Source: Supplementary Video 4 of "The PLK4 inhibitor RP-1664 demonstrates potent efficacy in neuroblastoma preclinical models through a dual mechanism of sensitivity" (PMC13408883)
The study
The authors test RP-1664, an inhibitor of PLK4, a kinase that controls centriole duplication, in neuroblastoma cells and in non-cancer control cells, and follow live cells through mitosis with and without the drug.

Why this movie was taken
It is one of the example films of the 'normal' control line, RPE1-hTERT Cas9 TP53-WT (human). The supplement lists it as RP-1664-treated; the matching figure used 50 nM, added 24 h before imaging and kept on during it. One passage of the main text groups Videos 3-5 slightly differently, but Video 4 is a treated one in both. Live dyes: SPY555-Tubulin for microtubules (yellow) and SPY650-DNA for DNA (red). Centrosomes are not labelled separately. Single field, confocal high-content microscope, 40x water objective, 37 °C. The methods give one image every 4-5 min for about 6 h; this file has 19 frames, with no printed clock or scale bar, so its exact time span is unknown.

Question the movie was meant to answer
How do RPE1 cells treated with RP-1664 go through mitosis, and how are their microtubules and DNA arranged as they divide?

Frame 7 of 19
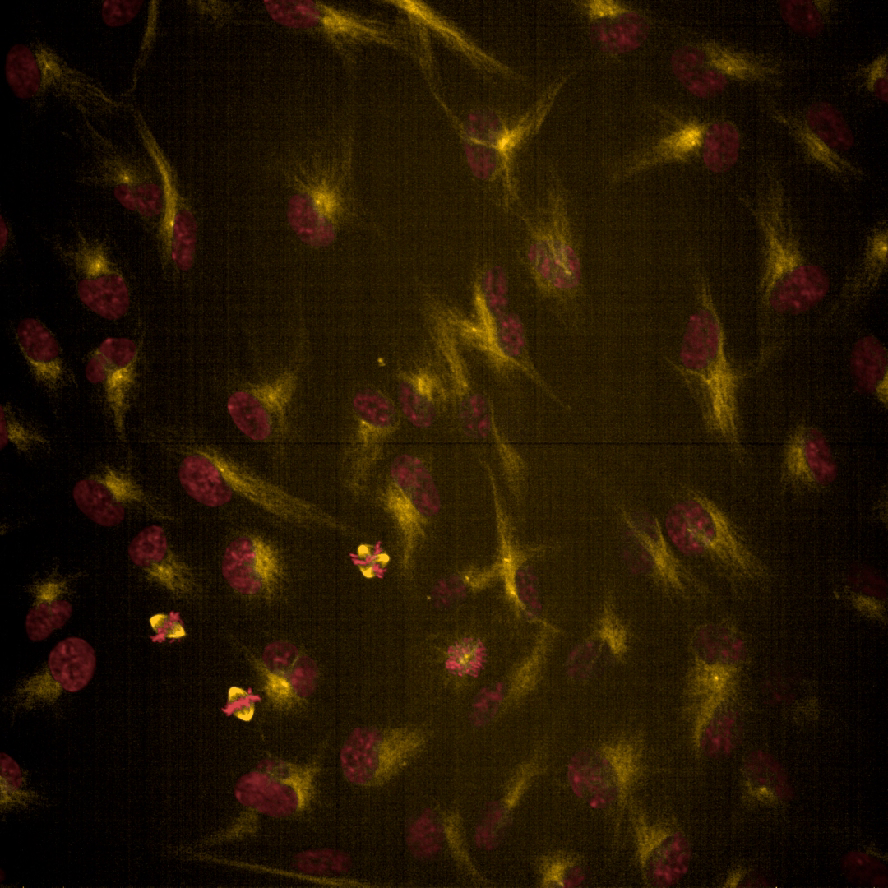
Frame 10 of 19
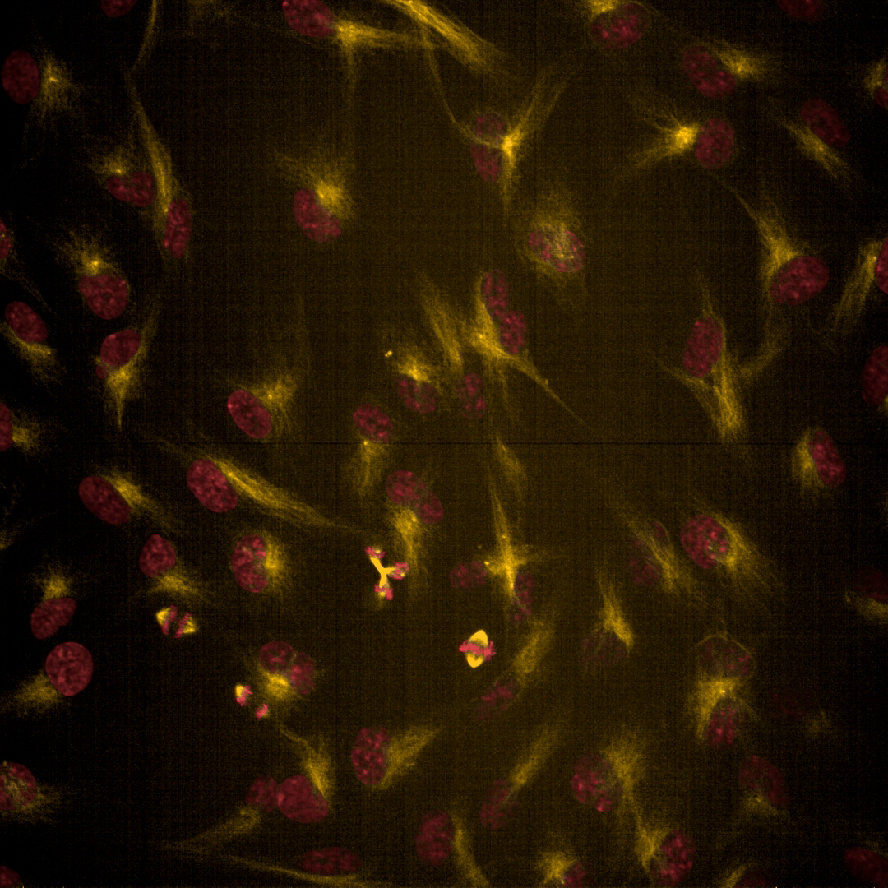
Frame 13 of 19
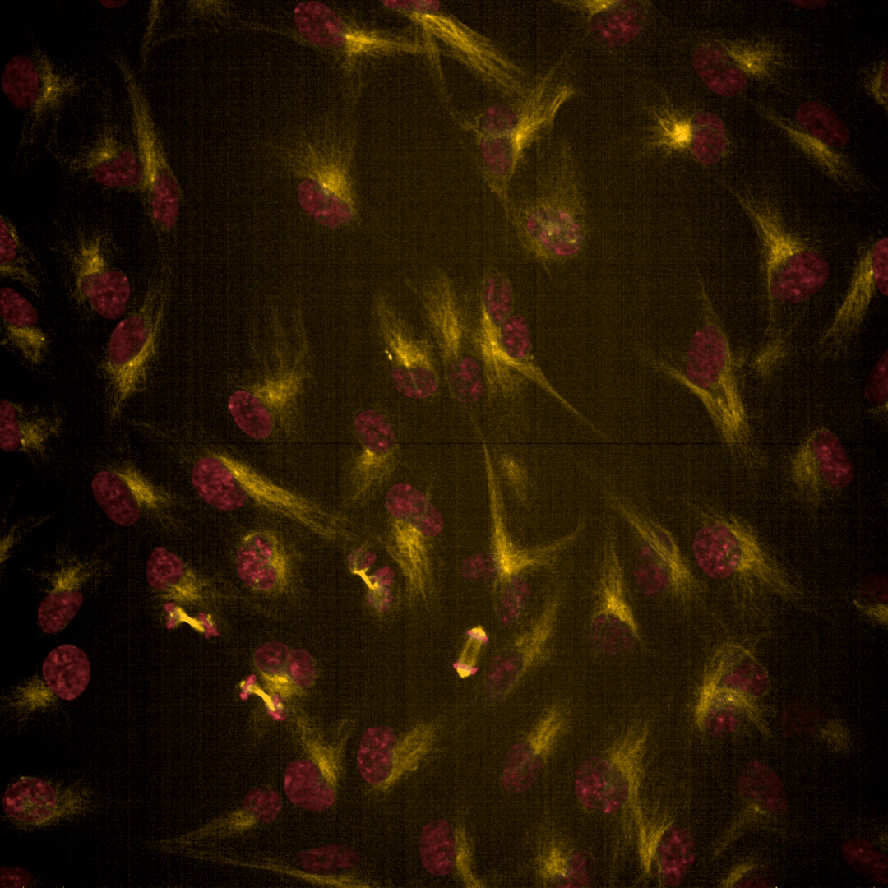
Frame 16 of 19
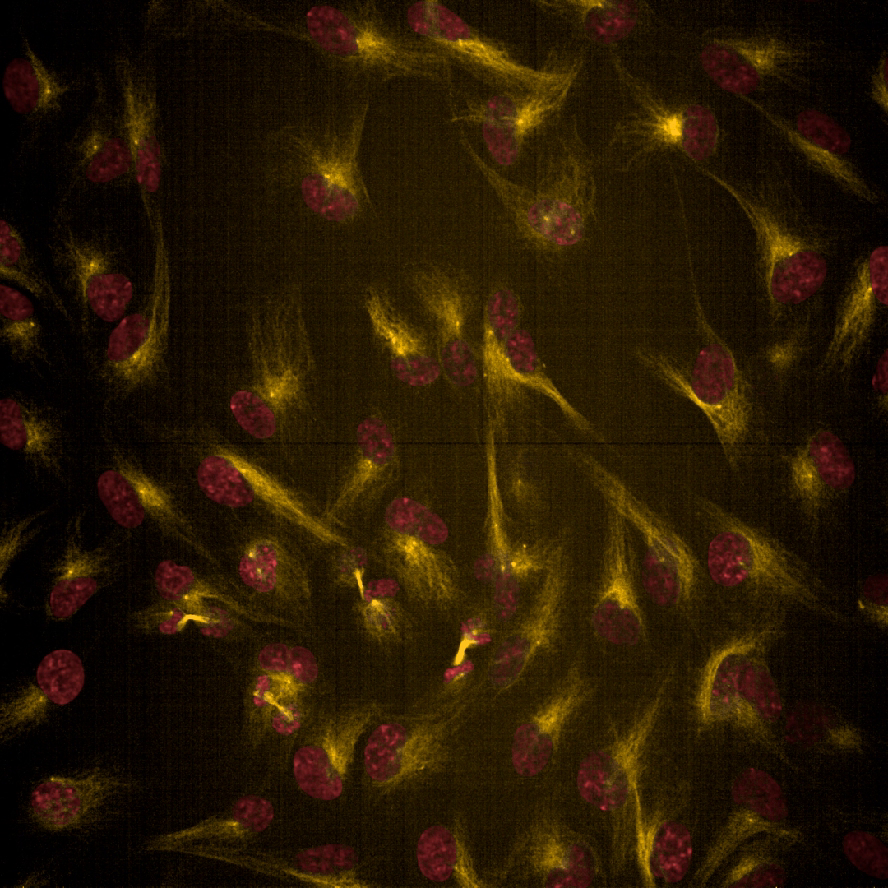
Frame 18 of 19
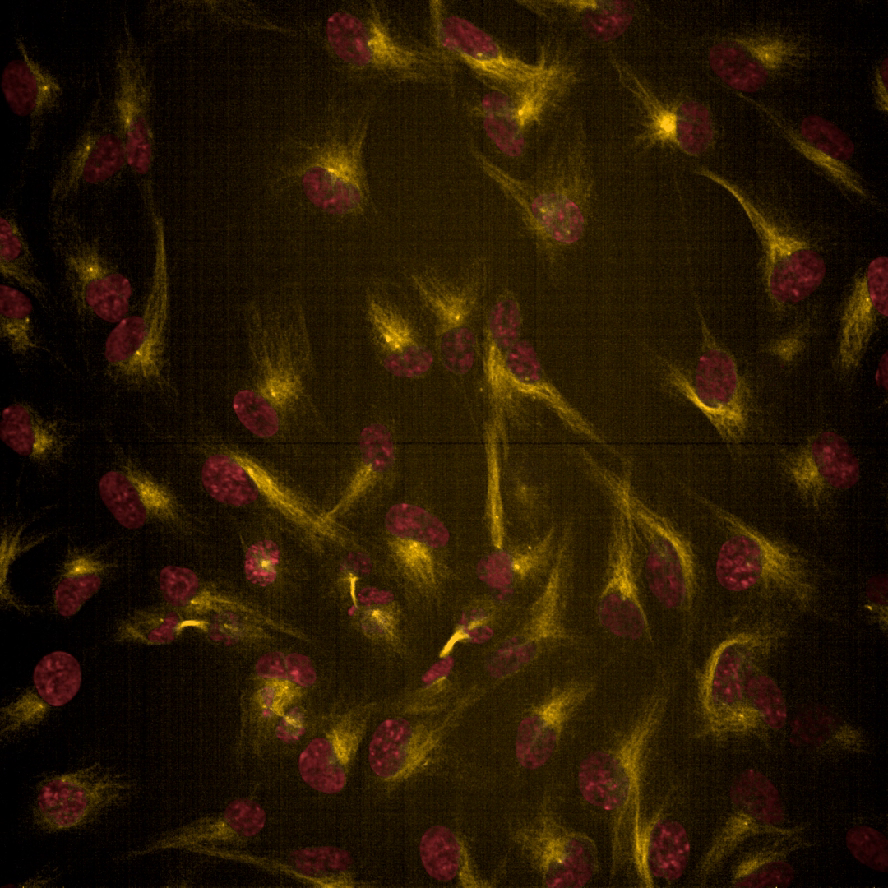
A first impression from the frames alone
A three-way anaphase loses one arm and probably resolves into one mononucleate and one binucleate daughter. Seen: the Y-shaped central spindle of frames 9-10 becomes a single bundle by frame 11. The bundle thins to one bridge, with one nucleus at one end and two unfused nuclei at the other. Inference: cytokinesis cut only between the single mass and the pair, which puts two chromosome sets in one cell. Three-way chromosome segregation followed by two-way cytokinesis would create a binucleate, probably aneuploid cell in one mitosis. How one arm lost out within about one step is unexplained; pole spacing, furrow failure and bundle coalescence are all possible.

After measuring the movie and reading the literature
Three-way chromosome split, only one bridge seen
One drug-treated human cell pulled its chromosomes to three poles but ended with one visible bridge, a single nucleus at one end and a pair at the other, so one daughter may have two nuclei, although no cell edge is visible to prove it.

No marker in this movie shows the cell edge, so the binucleate daughter cannot be proved, and two substitute tests did not favour it. What can be said is narrower than the first reader's title.

The observation is real, in one cell. Cells given a low dose of a PLK4 inhibitor can enter mitosis with too many poles. The central RPE1 cell had three, split its chromosomes three ways in frame 8 and made a Y-shaped midzone in frames 9-10. By frame 11 this was one bundle, later one bridge with nucleus A at one end and unfused nuclei B and C at the other. B and C were the closest masses from frame 8 on. Their polar dots went from 28 px apart to 10 px to one resolved dot between frames 10 and 12, and one aster focus then lay between the nuclei. A bright DNA lobe appears at the bridge end from frame 16.

The interpretation is partly supported. Merged dots and a shared aster focus favour one cytoplasm. Against it, B-C approach (0.72 of the starting distance) is matched by an ordinary two-way division in the same field (0.76), so approach itself says little. In 1 of 7 two-way divisions the bridge left the plane for two frames and returned, so a missing B-C bridge is not proof. The aster surrounds C but not B. I give two-way cytokinesis with a binucleate daughter about 60% and three daughters about 30%. Whether a B/C furrow failed, regressed or never formed is untested, as is aneuploidy.

Repeats are few. One of three abnormal mitoses cropped in treated CHP134 Video 2 looks similar; another gives three nuclei. The four RPE1 divisions examined in Videos 3 and 5 are two-way.

The paper already plots this cell: the bottom row of Fig. 5A matches frames 1-16, with the collapse to one bridge, labelled "multipolar segregation". The passages read do not discuss how it ends. Supplementary Fig. 3C shows a CHP134 cell that keeps its Y for about 50 min, so collapse is not the only course. Fig. 4 is unrelated.

The outcome also has precedent: in asbestos-treated RPE-1 a multipolar telophase made three cells, two fused, and two daughters were seen (PMC4891019), and tripolar MCF10A progeny become polyploid through cytokinesis failure (PMC13325660). What remains is one further case, after a PLK4 inhibitor, with pole spacing measured through the collapse, and a simple test of whether the closest poles predict the binucleate pair.

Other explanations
1. Three daughters, with a complete B/C boundary whose bridge is thin or out of plane: about 30%. For: B lies outside the aster edge; Video 5a loses sight of its bridge for two frames. Against: one dot and one aster focus for B and C; no B-C bridge for five frames. A is as dim as B (30-44), so dimness alone does not make B a separate cell.
2. A B/C furrow formed and then regressed, or two daughters fused: a sub-route of the main reading that this movie cannot separate from no furrow at all. Reported in RPE-1 (PMC4891019).
3. Trapped chromatin blocked the B/C furrow: about 15% as a contributing cause. For: trailing chromatin in frames 8-9, late DNA lobe. Against: the lobe is at the A-side bridge, which narrowed anyway.
4. Arm B tilted out of plane in frames 11-13 without really being lost: about 10%, overlaps with rival 1.
5. Splice, display artefact or overlapping cell: below 3%; the published strip shows the same sequence.

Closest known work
Nearest, passages read: PMC4891019, live RPE-1 after chrysotile. Fig. 3E: "Multipolar telophase of RPE-1 cell generated 3 cells, but 2 of them fused and during cytokinesis only 2 daughter cells were observed"; 3F similar. Same cell line, same three-to-two outcome. Differs: asbestos; 3F began multinucleated; described as fusion. What is left as new here: one more case, after a PLK4 inhibitor, with pole spacing and dot merging measured at each frame.
PMC13325660 (passages read): MCF10A; about 75% of non-chaotic tripolar progeny polyploid, attributed to cytokinesis failure during or after tripolar mitosis. No pole geometry in those passages.
PMC6422193 (passages read): RPE-1 with induced PLK4; about 85% bipolar exit, the rest multipolar; progeny of multipolar divisions did not re-enter the cycle during the movies. Daughter nuclei not described in those passages.
PMC2289843 (passages read): near-random segregation in multipolar anaphases. PMC5575028 (one passage) and PMC6721694 (passages): related, no match found.
PMC7349700, PMC9016623 (search openings only): Dictyostelium furrows form between asters. PMC2629214 could not be opened and is not used.

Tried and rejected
B-C approach as proof of shared cytoplasm: rejected, ordinary sisters also re-approach. Missing bridge as proof of no boundary: weakened by Video 5a; my earlier statement that all bipolar divisions keep a bright bridge was wrong and is withdrawn. A check uses hand seeds; the distances for Video 3 left at frames 10-12 disagree with the picture and are not relied on; its tripolar bridge midpoint in frame 18 (9) misses the bridge. Cytoplasmic tubulin as a membrane substitute: inconclusive. DNA sum as ploidy: A falls from 8,368 to about 4,700 while B stays near 10,000-12,800, so focus dominates. Chromatin inside the bridge: not shown by colour unmixing. Frame 19 discarded as a duplicate.

